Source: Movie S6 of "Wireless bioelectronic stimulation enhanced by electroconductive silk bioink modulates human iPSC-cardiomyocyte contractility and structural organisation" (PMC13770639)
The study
The authors make a printable, electrically conductive hydrogel from silk fibroin and the conducting polymer PEDOT:PSS, seed cardiomyocytes derived from human iPS cells (SFCi55 line) on its surface, and test wireless electrical stimulation (WES) delivered through the dish bottom.

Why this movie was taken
It is the unstimulated condition on SF6PP12, the gel with the lower PEDOT:PSS content (6 wt% silk, 0.12 wt% PEDOT:PSS), on day 8. Companion movies show the same gel with WES and a gel with more PEDOT:PSS. Single panel, bright-field, 4X objective, greyscale, no fluorescent marker. The methods give 15 frames/s for acquisition, but the file was re-edited and many frames are repeats, so real timing is unsure. No clock or scale bar is printed. The VEED logo and the text label are overlays added in editing. The paper does not name the dark rounded structures in the field.

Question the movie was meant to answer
Is there any contractile movement in these unstimulated cells, and if so where, how often and how regularly?

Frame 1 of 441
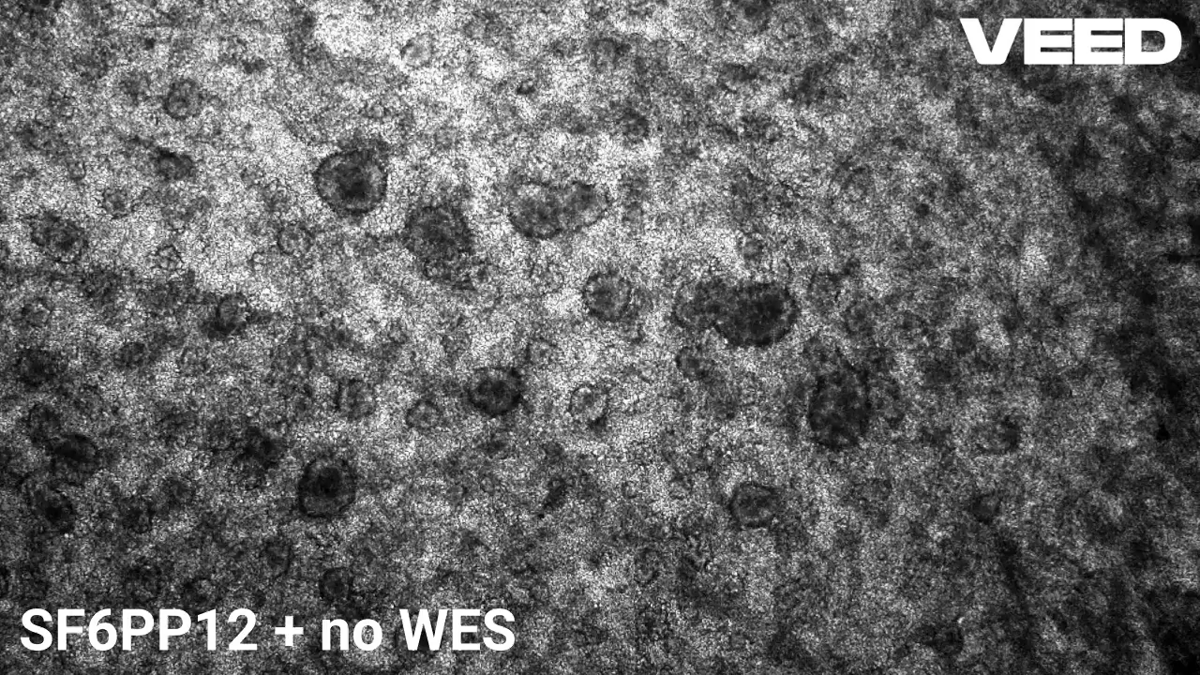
Cardiomyocytes derived from human iPS cells are sitting on a soft silk fibroin gel threaded with the conducting polymer PEDOT:PSS, on day 8 and without wireless stimulation. Any beat here would therefore have to start in the cells themselves. In iPS-derived cardiomyocytes generally, immature membranes can depolarise spontaneously, calcium enters and triggers further release from the sarcoplasmic reticulum, and the sarcomeres shorten. Gap junctions pass the excitation between touching cells, so a connected group contracts as a unit, while separated groups can keep their own rhythms. A conductive gel might help couple them electrically, but contraction alone would not prove that.

The dark, rounded bodies are probably multicellular cardiomyocyte clusters, thick enough to block transmitted light; gel inclusions or dead aggregates remain possible, since nothing labels them. Most stand apart, several with a dense core inside a clear rim, while a few are elongated or lobed, as if neighbouring clusters had fused. No continuous, aligned muscle sheet is resolved between them, although thin cells could be lost in the gel's grainy texture. One still frame cannot separate rest from contraction. Repeated, reversible shortening of a cluster, or tugging on the gel around it, would reveal live contractile tissue; synchrony between clusters would suggest coupling, electrical or mechanical.

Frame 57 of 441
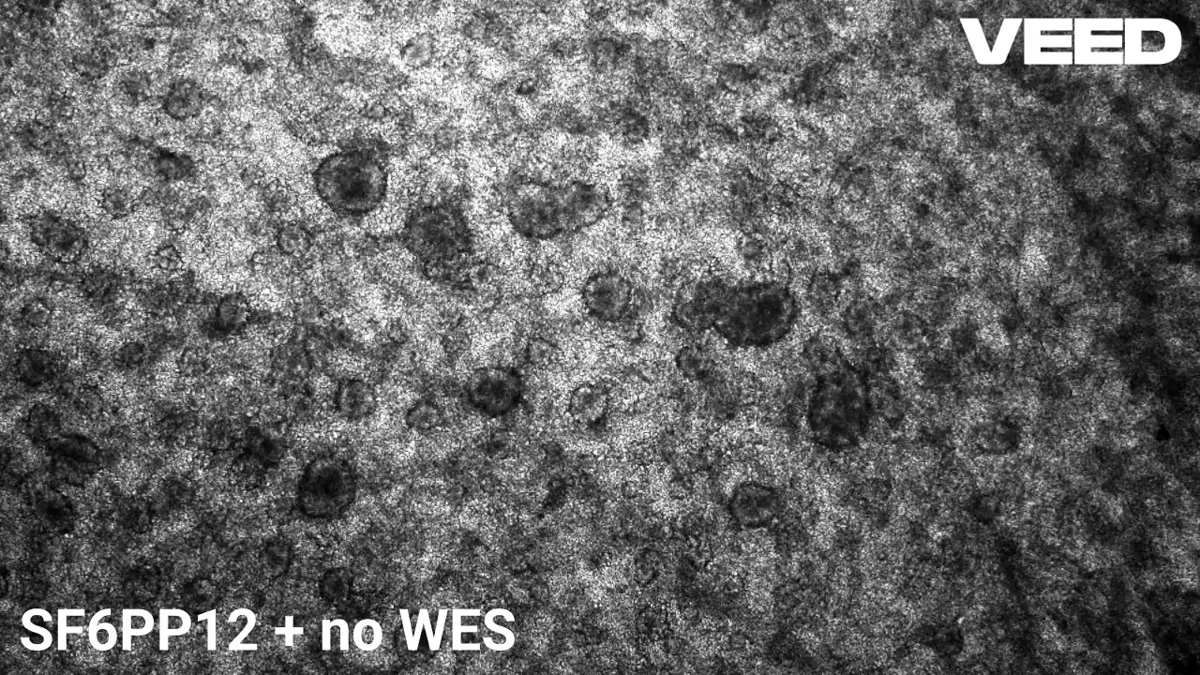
The cardiomyocytes are already beating on their own, in many small groups that take turns. As the movie opens, clusters in the crowded group near the left edge are relaxing. A cluster just above that group then contracts and lets go by about frame 31, a pale ring-like cluster in mid-field contracts around frame 14, and the cored cluster draws in slightly around frame 27 together with a small cluster below it. Further small clusters toward the darker margin follow near frame 40. The rimmed, ragged-edged and lobed clusters rest meanwhile.

Each movement reverses within about 25 to 35 frames and hardly displaces a cluster, so it is easily missed by eye. Because new pictures appear only about every four frames, that is roughly half a second at the stated acquisition rate, fitting one calcium transient: calcium enters, the sarcomeres shorten, and calcium removal lets them spread. Without WES, each group probably has its own pacemaker cells. The different timings show that no single excitation has crossed the whole field.

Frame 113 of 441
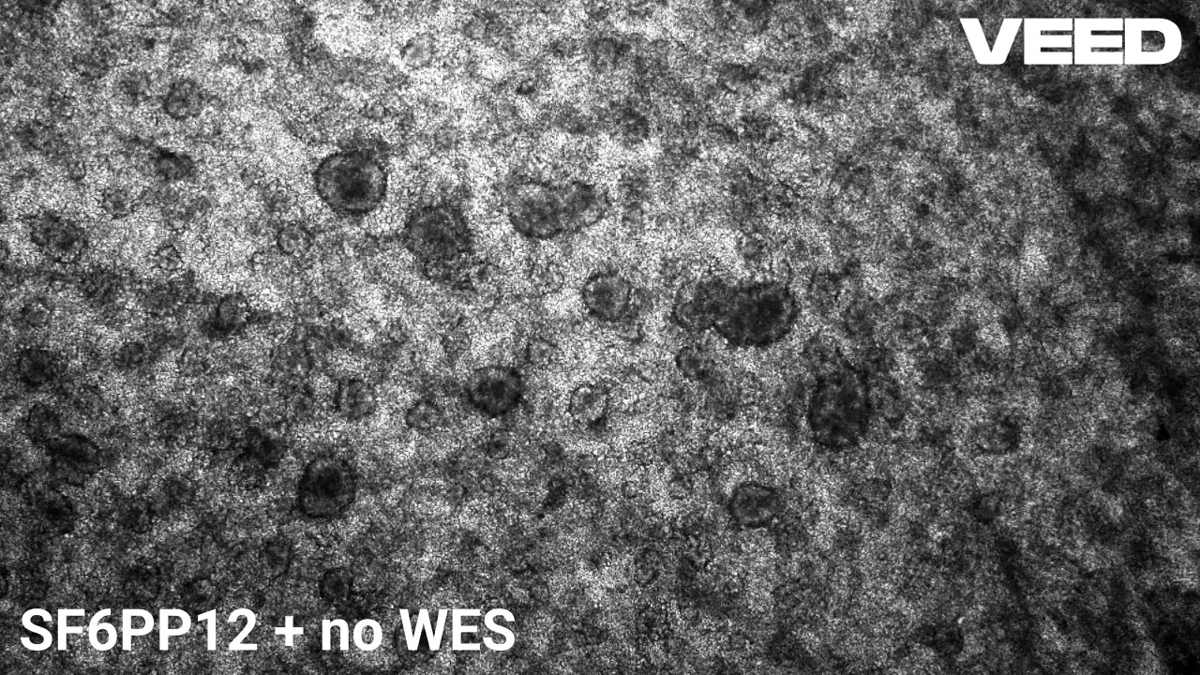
The beating passes to other groups of cardiomyocytes. From frame 57 a broad patch beside the cored cluster contracts as one unit, taking in a dark irregular cluster, several small rounded ones and the grainy surface between them, and it relaxes by about frame 83. The elongated dark cluster nearer the dark margin then contracts from about frame 70 and relaxes by frame 96. The rimmed, ragged-edged, lobed and paired clusters are still at rest until the very end, when a small rounded cluster between the lobed and paired ones starts to draw in.

Movement in the surface between the clusters of that patch points to thin cardiomyocytes bridging them, or to gel being pulled along; bright-field contrast cannot say which. A shared onset fits gap-junction coupling within the patch. The cored cluster stands right beside it yet had contracted some 30 frames earlier, so coupling stops over a very short distance. A conductive gel underneath has not been enough, here, to bring such neighbours together.

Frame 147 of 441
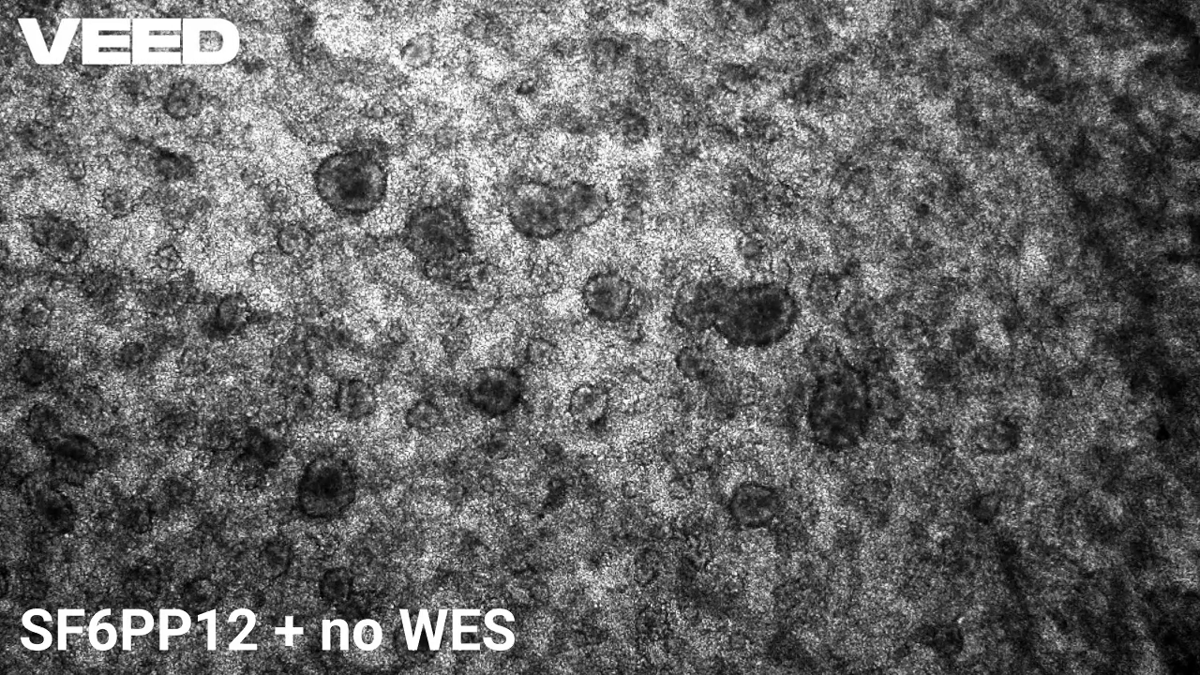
The large central clusters now contract together, the strongest beat so far. The small rounded cluster between the lobed and paired ones leads, the lobed and ragged-edged clusters follow by frame 117, and the rimmed cluster and paired dark body by frame 121. Both ends of the lobed cluster draw in, shortening it by about 3 percent, and the surface between it and the ragged-edged cluster moves in step. All are largely relaxed by the end.

The order suggests excitation spreading through connected cells within about two acquired pictures, some 0.1 second at the stated rate; gap junctions through thin bridging cells are the likeliest route. A mechanical route is also possible: cardiac spheroids that did not touch synchronised through a shared movable surface (PMC8313529). Meanwhile the cluster above the crowded group contracts a second time around frame 139, about 133 frames after its first beat, or roughly two seconds. The crowded group itself contracts around frame 130. Separate groups therefore keep their own rhythm while the central one beats.

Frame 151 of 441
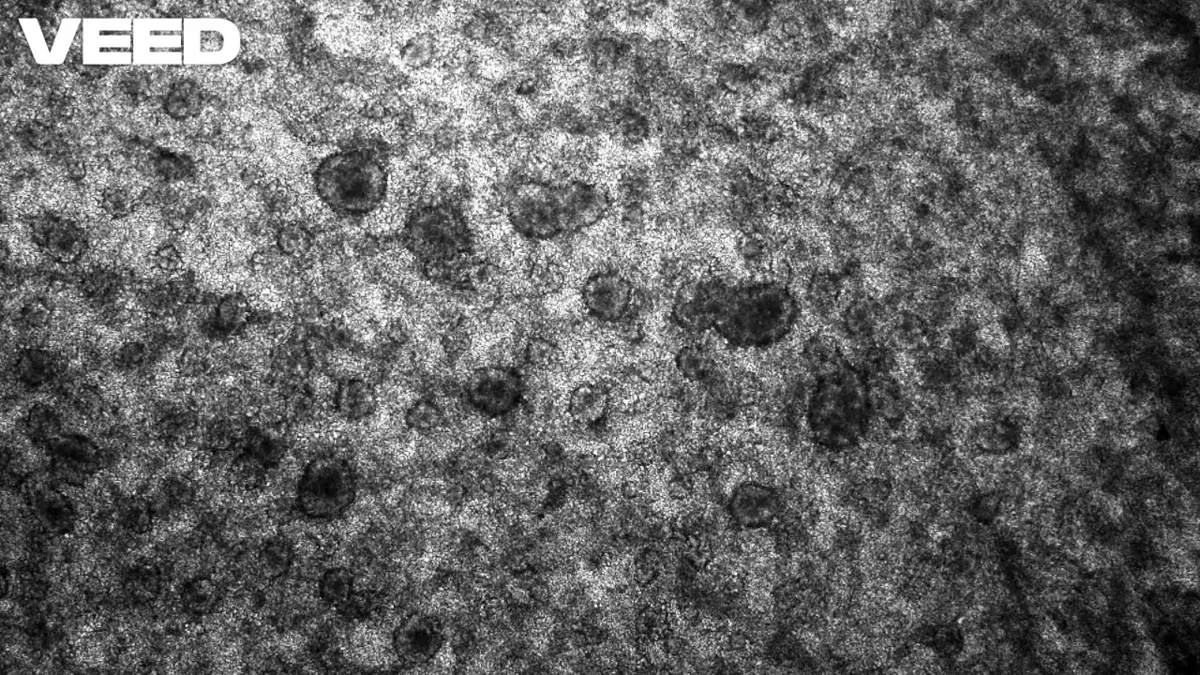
The central clusters finish relaxing while the cored cluster starts its second contraction, about 124 frames after its first. A small rounded cluster beyond the elongated one, toward the lower edge, also begins to draw in. One group of cardiomyocytes is therefore clearing calcium while others are just releasing it, which is what independent pacemakers would give. The dark clusters now exposed along the lower edge did not form or move in; the printed label had covered them.

This interval contains only one new picture, under a tenth of a second at the stated acquisition rate, so it catches the start of shortening but not a whole beat. The newly exposed clusters cannot yet be judged contractile or still.

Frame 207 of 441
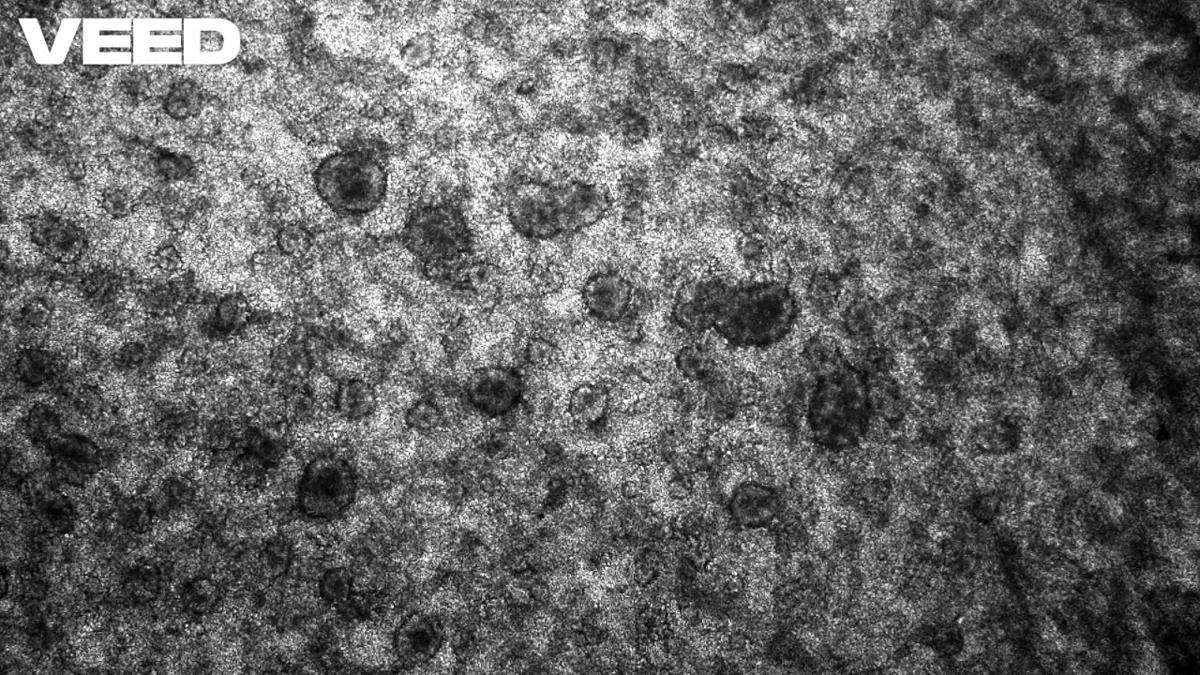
Groups of cardiomyocytes outside the centre contract one after another. The cored cluster completes its beat by about frame 177, and the clusters newly exposed below it relax at about the same time, so they belong to the active tissue. The broad patch beside the cored cluster contracts from frame 164 to about 190, its second beat after an interval of some 107 frames, and the small rounded cluster near the lower edge relaxes by about frame 186. The rimmed, ragged-edged, lobed and paired clusters rest throughout.

Neighbours again differ in timing: the patch starts about 13 frames after the cored cluster, whereas it started about 30 after it on the previous beat. A drifting lag means that they are not locked to each other and probably run on separate pacemakers. This interval holds about 13 new pictures, just under one second, so the central clusters' rest is simply part of their cycle. Shortening and relaxing without any stimulus argue that these cells are alive and excitable.

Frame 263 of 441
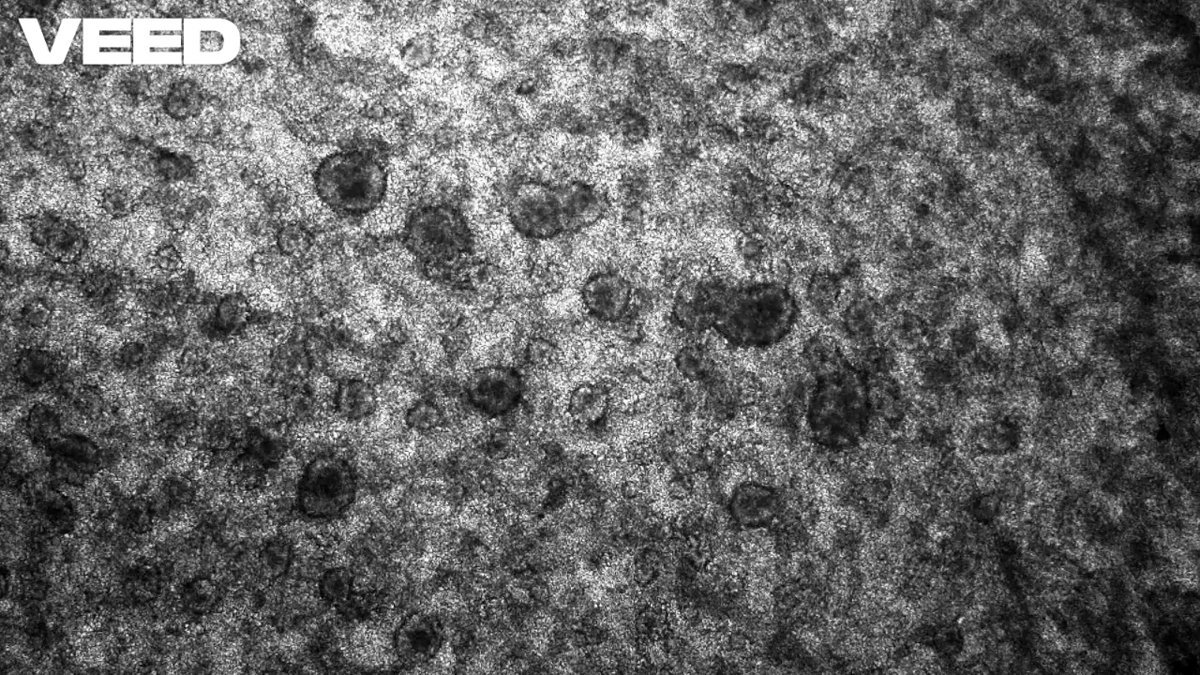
The central clusters begin their second contraction near frame 241. The lobed cluster draws in both ends by the same small amount as before, the ragged-edged one contracts with it, and the rimmed and paired clusters follow within one or two acquired pictures. They are still drawn in at frame 263. About 129 frames, roughly two seconds, separate this onset from their first, so the same connected cells are probably being driven by a repeating pacemaker. The encoder refreshes the picture at frame 250, but the contraction is already under way and does not depend on that jump.

Before it, the elongated dark cluster contracts again from about frame 216 to 241, some 146 frames after its first beat. The pale ring-like cluster also repeats, after about 200 frames, so its pacemaker is slower. Calcium activation of the sarcomeres explains shortening at different times in different places. A focus shift would alter the whole field together, whereas here the bare gel toward the dark margin stays still.

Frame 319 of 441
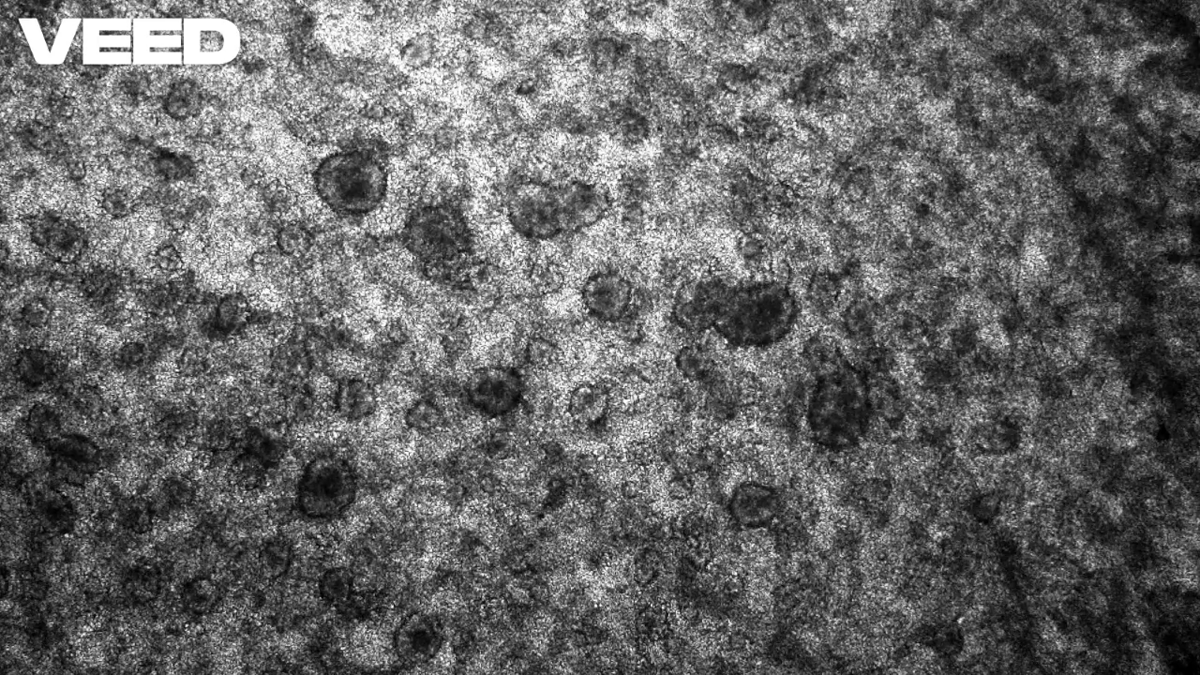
The central clusters relax early in this interval: the lobed cluster's ends return to their resting positions by about frame 280 and the ragged-edged, rimmed and paired clusters spread again. Removal of calcium back into the sarcoplasmic reticulum, releasing the sarcomeres, would give this.

As they let go, the groups toward the left and lower edges contract. The broad patch and the crowded group begin near frame 267, the cluster above the crowded group near 271, and the cored cluster with the lower-edge clusters near 276; most are relaxed by about frame 305. These are third beats for the patch, the cored cluster and the one above the crowded group. The cored cluster has kept almost equal intervals, about 124 and 125 frames, and the cluster above the crowded group about 133 and 132, so each rhythm looks fairly regular. The groups now fire closer together than before, probably because unequal rhythms drift past one another; that need not mean they have become coupled.

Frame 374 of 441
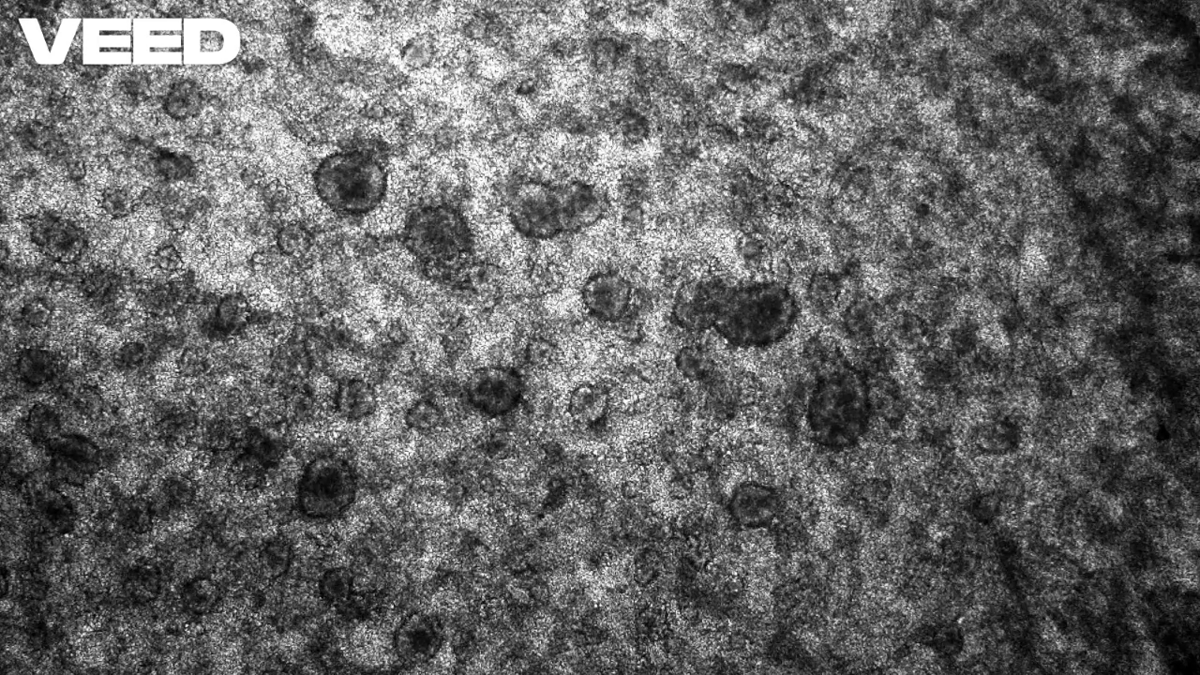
A mostly quiet stretch ends with the third contraction of the central clusters. Around frame 327 the small rounded cluster near the lower edge contracts again, about 176 frames after its last beat, together with a few small clusters on the far side of the field. The elongated dark cluster starts its third beat near frame 361, keeping its interval of about 145 frames. Then the ragged-edged and lobed clusters draw in at frame 370, with the rimmed cluster and the small rounded one beside the lobed cluster following by 374. The surface bridging the ragged-edged and lobed clusters moves with them.

The central onset comes about 124 frames after the previous one, against about 129 before, so this rhythm is nearly regular at roughly one beat every two seconds. The slower elongated cluster has its own steady interval. Spontaneous depolarisation at different rates in separate pacemaker cells would explain both, with coupling strong inside the central group and weak outside it.

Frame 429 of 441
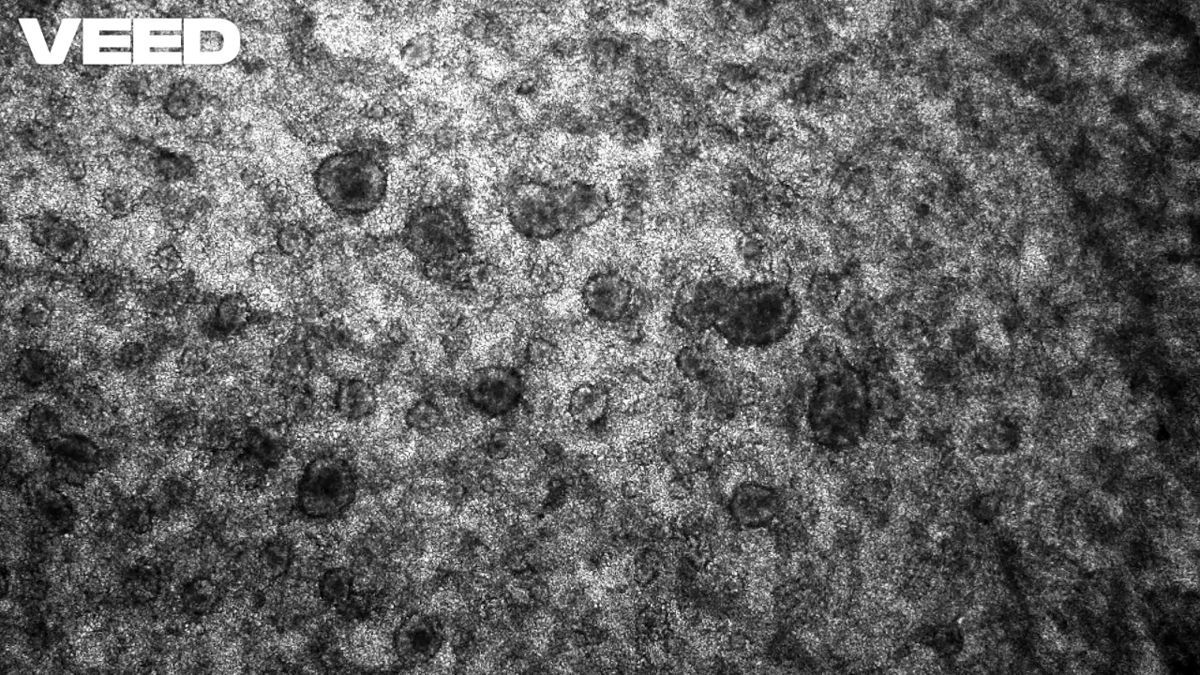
The central clusters complete their third contraction: the paired dark body joins last, near frame 379, then the lobed, ragged-edged and rimmed clusters are half relaxed by about frame 400 and the paired body by 409. Half-height duration is about 25 to 30 frames, some six or seven new pictures, or just over 0.4 second, a reasonable length for one cardiomyocyte twitch.

The peripheral groups follow as the centre relaxes. The broad patch contracts from about frame 387, the cluster above the crowded group from 391, the crowded group from 396, and the cored and lower-edge clusters from 400, each letting go between about frames 413 and 430. For the patch, the cored cluster and the one above the crowded group this is a fourth beat. The cored cluster's intervals are about 124, 125 and 124 frames, while the patch varies more, at about 107, 103 and 120. Regular beating without WES therefore persists locally, but the groups do not share one beat.

